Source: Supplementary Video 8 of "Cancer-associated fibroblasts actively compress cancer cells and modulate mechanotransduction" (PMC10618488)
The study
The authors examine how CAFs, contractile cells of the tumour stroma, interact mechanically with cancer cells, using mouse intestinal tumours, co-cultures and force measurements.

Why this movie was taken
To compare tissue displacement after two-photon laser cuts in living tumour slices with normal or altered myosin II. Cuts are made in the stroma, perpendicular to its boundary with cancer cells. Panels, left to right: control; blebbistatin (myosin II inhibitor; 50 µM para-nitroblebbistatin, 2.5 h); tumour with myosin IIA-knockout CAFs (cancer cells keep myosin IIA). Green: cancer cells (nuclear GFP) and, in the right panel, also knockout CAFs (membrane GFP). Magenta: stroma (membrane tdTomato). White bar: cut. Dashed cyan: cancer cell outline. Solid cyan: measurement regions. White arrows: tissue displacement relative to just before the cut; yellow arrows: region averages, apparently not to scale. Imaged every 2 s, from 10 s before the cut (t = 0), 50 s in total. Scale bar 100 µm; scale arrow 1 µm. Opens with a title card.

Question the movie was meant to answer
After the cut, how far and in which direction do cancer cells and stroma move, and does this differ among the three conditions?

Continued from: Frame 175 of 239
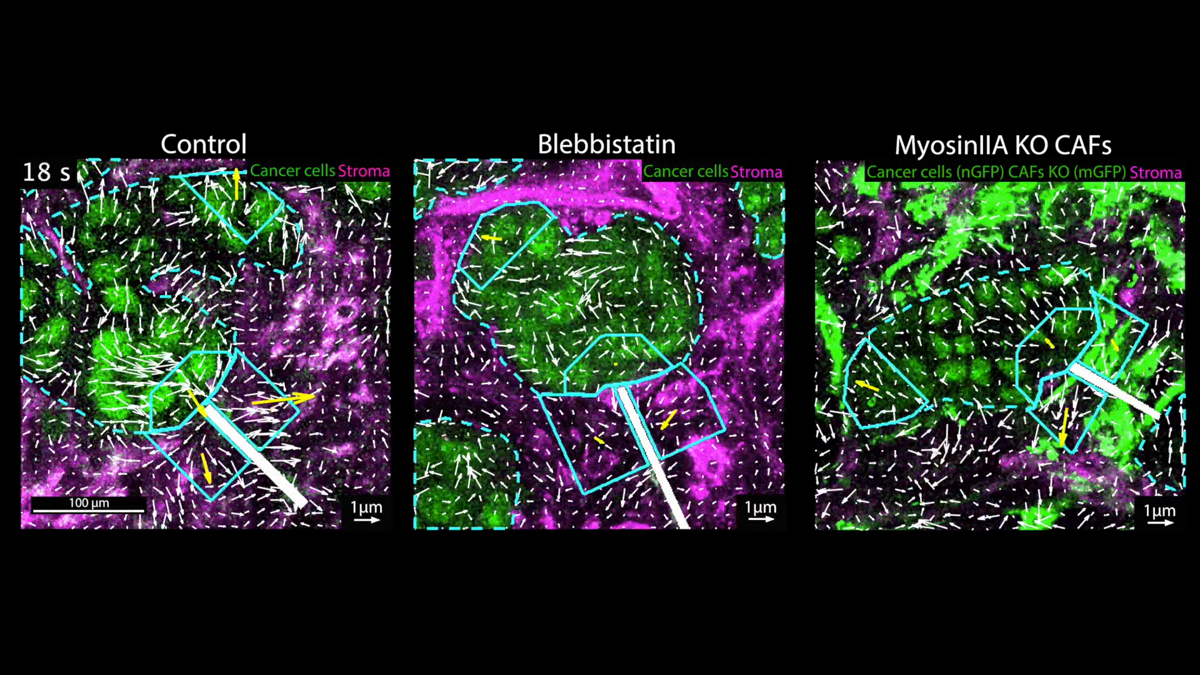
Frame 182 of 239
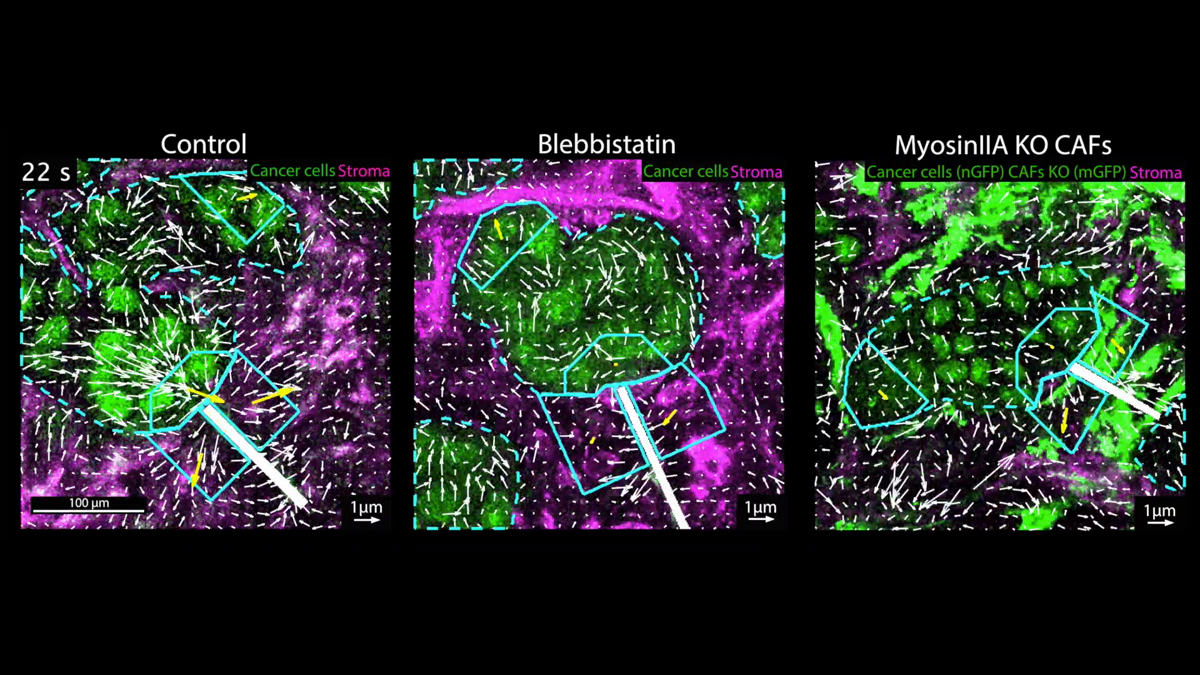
The control tumour's cancer cells now show the geometry of pressure relief most plainly. At 20 s, GFP-positive cells on different sides of the cluster's cut edge point inward toward the mouth of the cut, while one stromal flank points away from it. The other flank's average has shortened further and lies almost along the cut, pointing outward with hardly any retraction left. Slice drift would carry all of them one way, so local decompression fits better: the cluster probably bulges into the gap where its contractile wrapping was broken, perhaps taking that flank along. By 22 s the near-cut average is shorter and tilts toward one flank, but still points out of the cluster. The weakened flank points away from the cut again, though less strongly than at 16 s, so its dip at 18 to 20 s was largely reversible. The distant region's flip looks like noise.

Blebbistatin still shows no such convergence, with near-zero average displacement of cancer cells at the cut. In the knockout tumour, the cluster-wide displacement away from the cut weakens but does not fully disappear among cells in the nearer half, the opposite of decompression. One flank keeps a modest retraction.

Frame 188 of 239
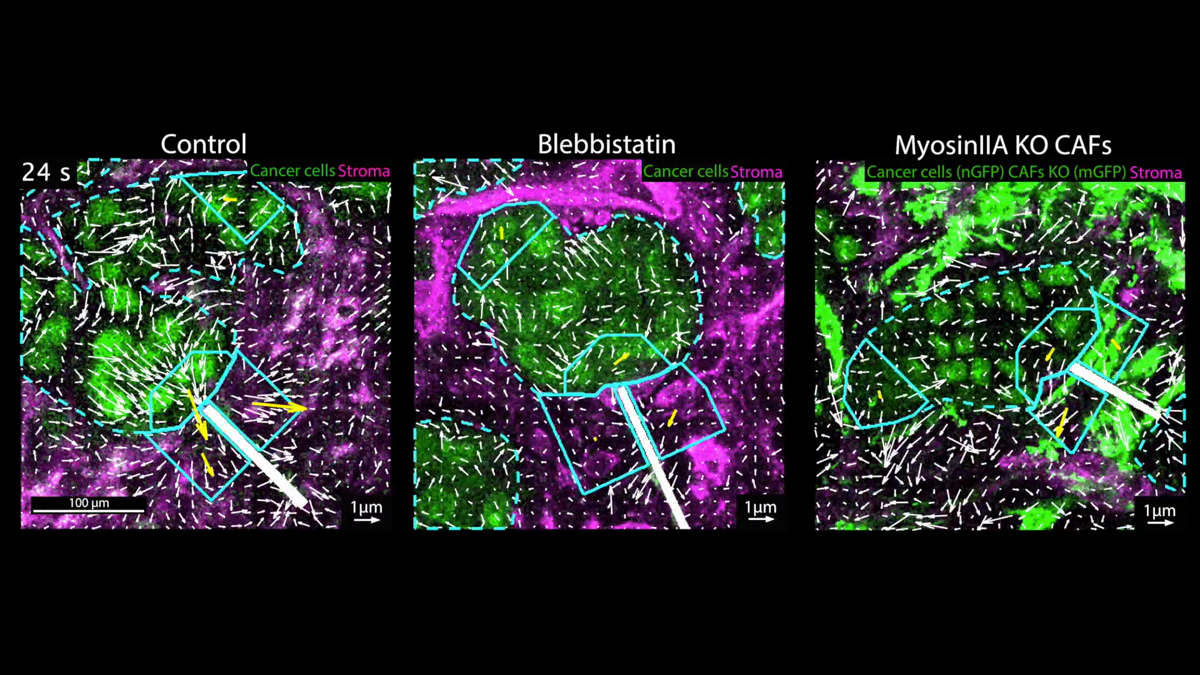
The control tumour still shows pressure relief at 24 s: cancer cells deep in the cluster converge on the mouth of the cut, and the near-cut average lengthens again, swinging across the cut's axis to tilt toward the other flank. The shortening at 22 s therefore looks like fluctuation, not the cluster being pushed back. Both flank averages also turn outward along the cut. The flanks remain separated, but one average is shorter and hardly a retraction. Cancer cells bulging outward could probably drag neighbouring stroma along, though a small local shift would look similar. The distant cancer region shrinks and reverses, so the whole slice is not moving with them.

With blebbistatin, cancer cells at the cut gain a small average oblique to the cut, while aligned displacements spread through the cluster. One flank barely moves and the other keeps its small displacement toward and along the cut; drift or noise fits better than decompression. In the knockout tumour, one flank keeps its modest retraction, but the small near-cut average lies across the cut's axis rather than toward the opening.

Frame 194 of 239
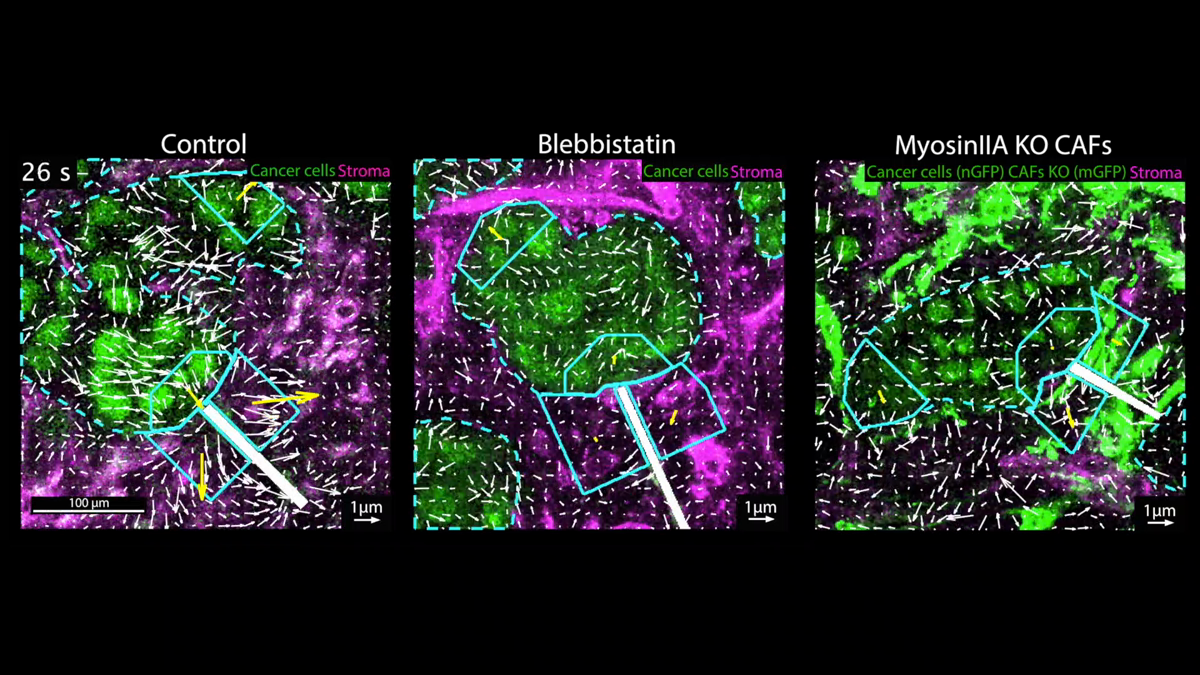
The control stroma remains recoiled. At 26 s both flank averages regain a strong component away from the cut, and the flank that had shortened lengthens. They also keep the outward component seen at 24 s, so retraction has been added back rather than the outward movement being undone. Dragging by bulging cancer cells therefore stays possible, but cancer cells at the cut have a shorter average that still points along its axis, which gives it no direct support. GFP-positive cells deeper in the cluster remain displaced toward the opening. Partial recoil of the cluster or fluctuation could explain the shortening. In the distant cancer lobe, long arrows cross in mixed directions and the average turns again, so its cells show no shared drift.

With blebbistatin, the alignment across the cluster largely breaks up, and the near-cut average stays tiny and changes direction, favouring noise or transient drift over decompression. In the knockout tumour, the retracting flank's average shortens and turns while cancer cells at the cut barely move; the residual recoil I attributed to this stroma is thus less steady than it seemed.

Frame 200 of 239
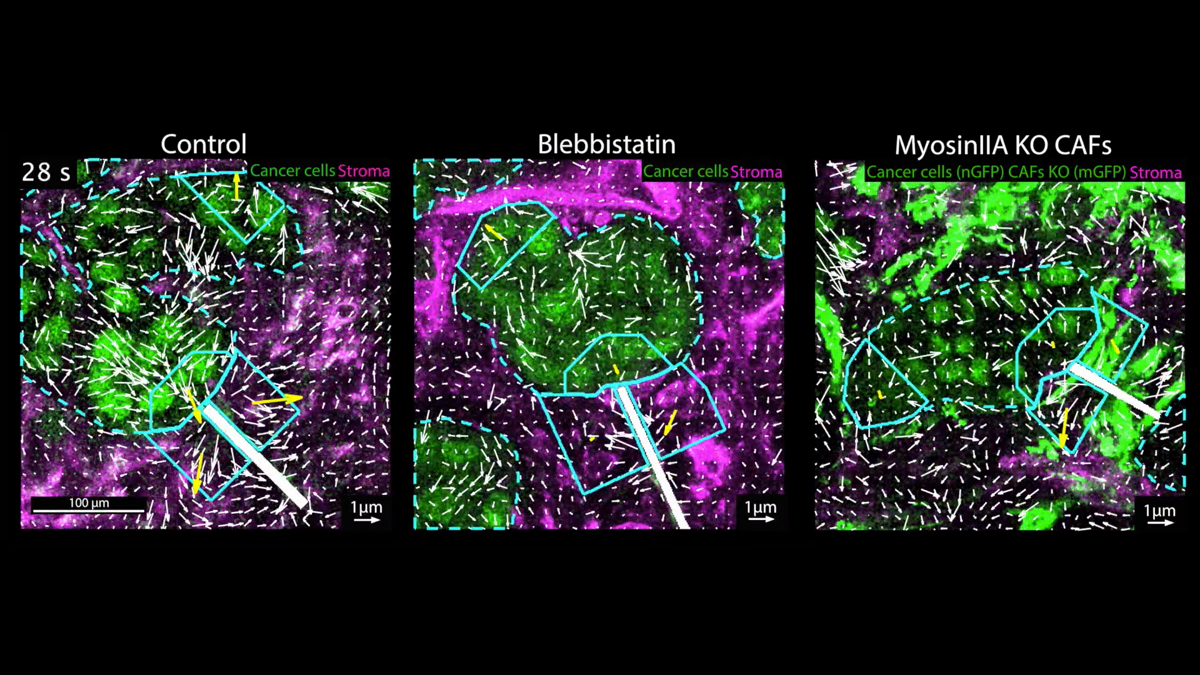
The control cluster still bears the imprint of relieved compression. At 28 s, GFP-positive cells deep in the cluster point more directly at the mouth of the cut, and the near-cut average lengthens again, tilting toward one flank. The shortening at 26 s therefore looks like fluctuation rather than the cluster springing back. Both stromal flanks stay retracted, each with a somewhat shorter average, but the broken contractile layer has not visibly re-tensed. Long arrows between the cancer lobes reorient within 2 s, probably from tracking noise.

In the knockout tumour, the retraction of the flank poor in membrane GFP lengthens again. The flank rich in recombined CAFs keeps a small displacement along and toward the cut, and nearby cancer cells barely move. My doubt about the retraction's steadiness was partly premature: some stromal tension probably remains, from myosin-competent cells or matrix, but without detectable decompression of the cluster.

With blebbistatin, one flank's average grows, pointing about equally along and toward the cut, opposite to recoil, while cancer cells at the cut show almost none. Longer displacements at the cluster's far edge are unlikely to reflect release at the cut.

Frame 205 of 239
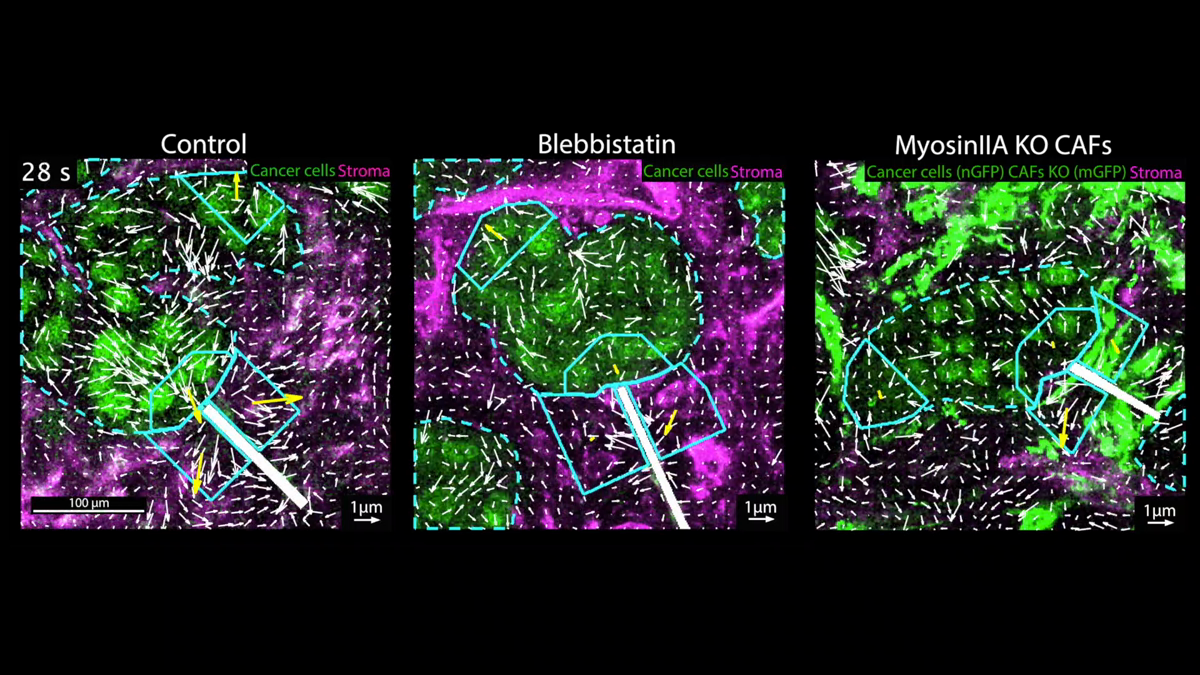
No experimental time has passed: the clock still reads 28 s and every displacement is unchanged, so the tissues neither re-tensed nor relaxed further.

The held state does show how far the recoil reaches. In the control, stroma well beyond the measured flank, on the side facing away from the cluster, carries small, aligned displacements pointing away from the cut, and these become weaker in more distant stroma. Displacements there were short and mixed before the cut, and the most distant stroma became aligned only well after the flanks had recoiled. The opposite flank is displaced in another direction, so a uniform slice shift cannot account for both. CAFs and matrix probably form a mechanically continuous network that spreads the released tension across many cells, although slow local drift could contribute, especially farthest out.

With blebbistatin, the stroma beside the cluster shows mostly tiny, poorly aligned displacements, consistent with little stored tension to spread. The bright tdTomato strands there show that stromal cells are still present, so loss of tension, rather than loss of stroma, is the likelier reason.

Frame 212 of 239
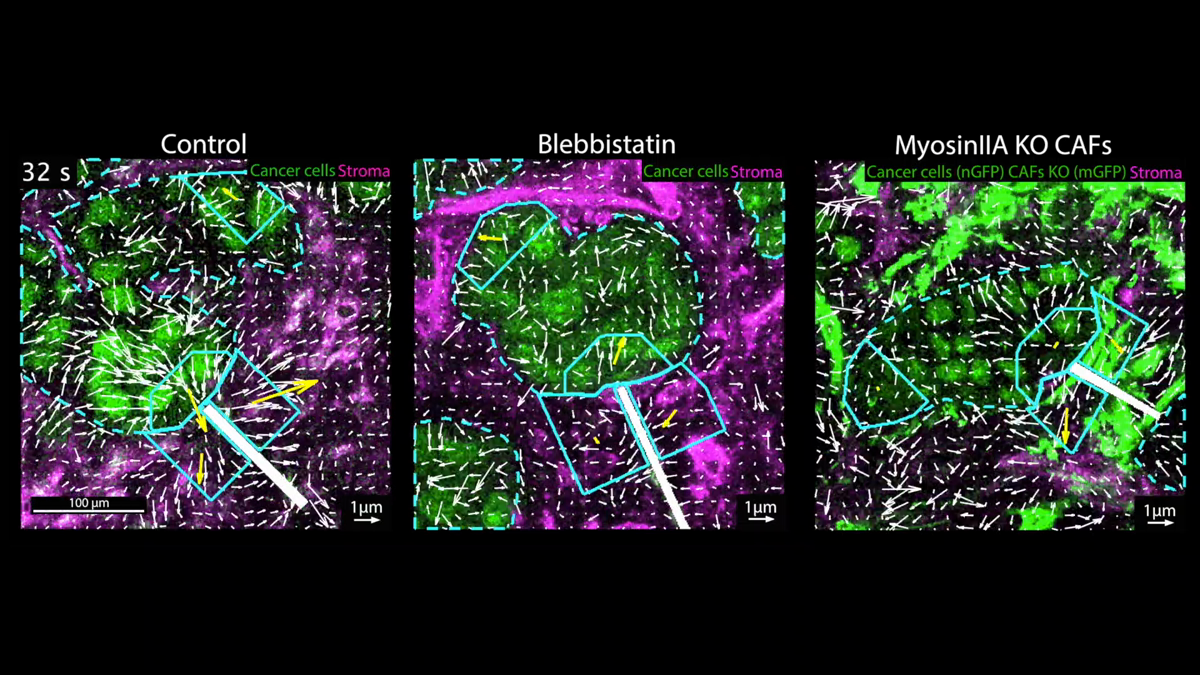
The control cluster shows its relief of compression more clearly, with no sign that cut stroma is closing or re-tensing. By 30 s the cancer cells' near-cut average lengthens, and GFP-positive cells from several sides of the cluster converge on the mouth of the cut; both persist at 32 s. One stromal flank also points farther from the cut. The other swings along the cut at 30 s, then returns to a shorter retraction, so a brief local shift may have been added to the recoil. The gain could be slow viscoelastic yielding after the elastic phase, but earlier fluctuations make continuing creep uncertain. The distant average stays small and keeps turning.

With blebbistatin, cancer cells at the cut now point into the cluster, opposite to decompression, while the one larger flank average shrinks. This favours drift or noise. In the knockout tumour, one flank remains retracted while the nearby cancer cells barely move, so residual stromal tension still comes without detectable release of the cluster.

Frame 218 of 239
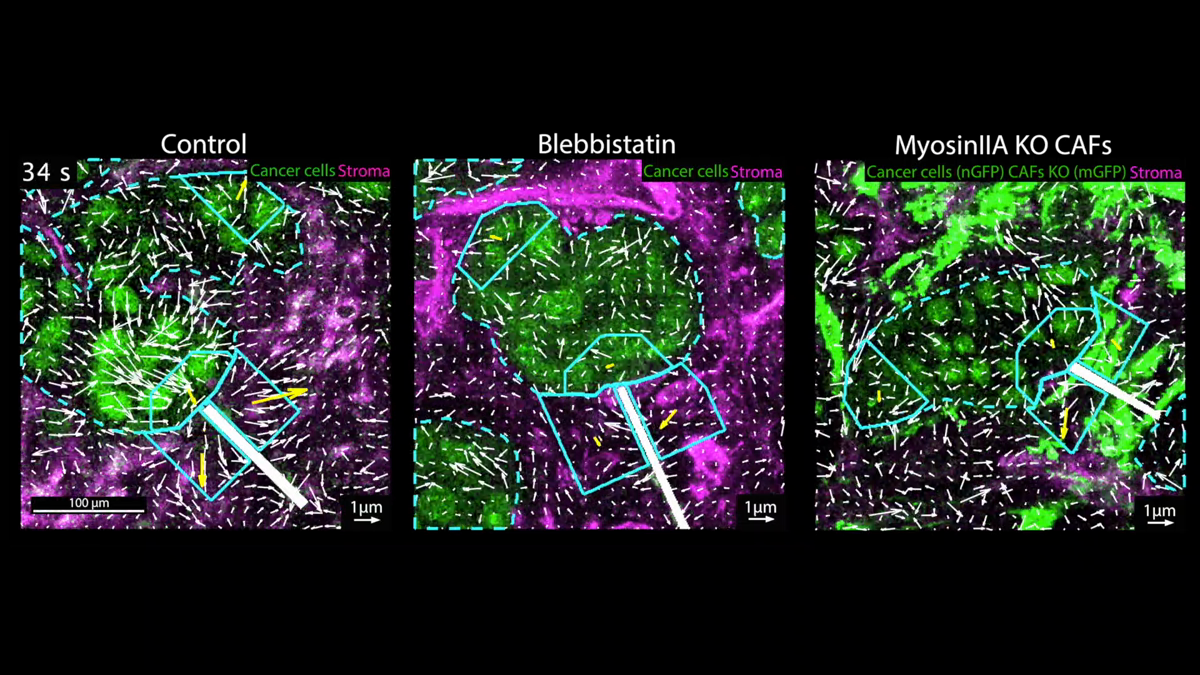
The control tumour stays in its recoiled state, but the extra outward movement of its cancer cells does not last. At 34 s their near-cut average shortens sharply while still pointing toward the opening, and one stromal flank's average shortens while the other's hardly changes. The gains at 30 to 32 s therefore look more like fluctuation than the slow viscoelastic yielding I suggested. The convergence of deeper GFP-positive cells on the mouth of the cut does persist, so the cluster still appears decompressed, with no concerted closure by the stroma. The distant average swings away from the cut, as it has done before.

With blebbistatin, the inward displacement of cancer cells at the cut nearly vanishes, supporting noise or drift rather than a stress response. In the knockout tumour, cancer cells in the nearer half of the cluster stay slightly displaced away from the cut, as they have been for many seconds, while one flank keeps its modest retraction. Relief of pressure should move those cells the other way, so slow local drift or pulling by tissue on the cluster's other side is likelier; the stroma's retraction again comes without release of the cancer cells.

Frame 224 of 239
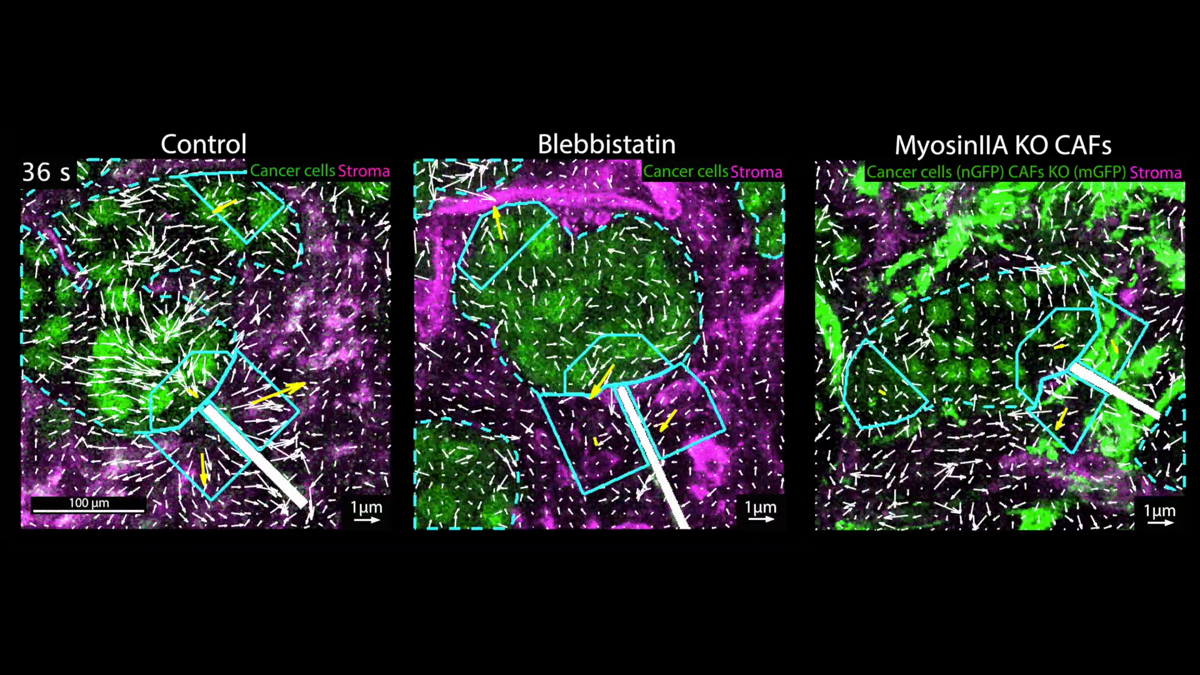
The control tumour stays recoiled, with both stromal flanks pointing away from the cut at 36 s, although their averages are slightly shorter. Cancer cells at the cut have an even shorter average, still toward the opening, while GFP-positive cells deeper in the cluster keep long displacements toward the cut side. This need not mean the cluster is being squeezed again: cells approaching the opening from different sides partly cancel in an average, though some relaxation or noise remains possible.

With blebbistatin, cancer cells at the cut abruptly gain a large oblique average out of the cluster, as decompression would predict. But the distant cancer region jumps about as far in the opposite direction, and the flanks do not retract, so tracking error or local drift is likelier unless it persists. In the knockout tumour, the retracting flank's average shortens and turns while nearby cancer cells barely move, leaving its residual tension weakly supported here.

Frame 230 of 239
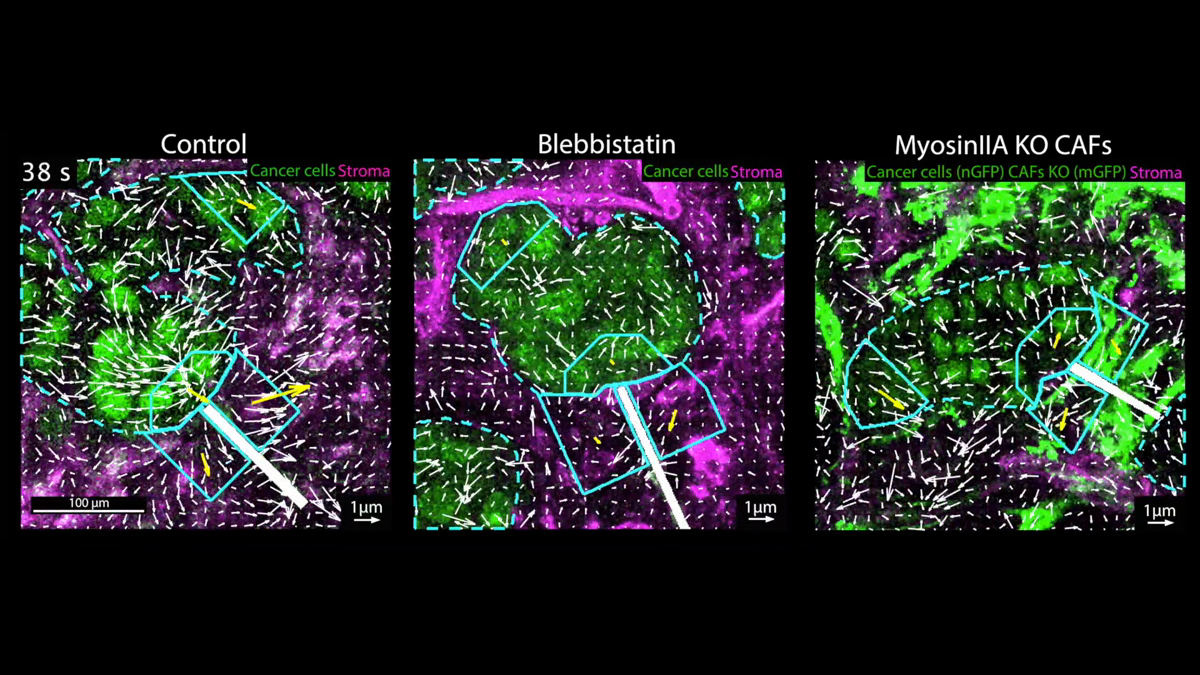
The control tumour remains partly decompressed, but less evenly than before. At 38 s the cancer cells' near-cut average lengthens slightly and lies nearly along the cut's axis, yet it stays at about half its usual length over the first 30 s. Deeper GFP-positive cells still converge strongly on the opening, so the cluster as a whole has not been squeezed back; cells beside the cut may have relaxed, or their opposing paths may cancel in the average. One stromal flank keeps its full retraction, while the other's has dwindled to a small part of what it was in the first 16 s. This could be local relaxation or drift; CAFs have not closed the gap.

With blebbistatin, the large out-of-cluster average collapses within 2 s, together with the opposite jump in the distant region. Lasting release would not vanish so quickly, which supports tracking error or local drift.

In the knockout tumour, the distant cancer region now jumps obliquely toward the cut side, farther than cancer cells at the cut, whose small average points across the cut's axis. Cells in between move in mixed directions and the dim stroma's arrows reorganise, so this resembles the 14 s artefact rather than transmitted decompression. One flank keeps a modest retraction, so some residual stromal tension remains plausible.

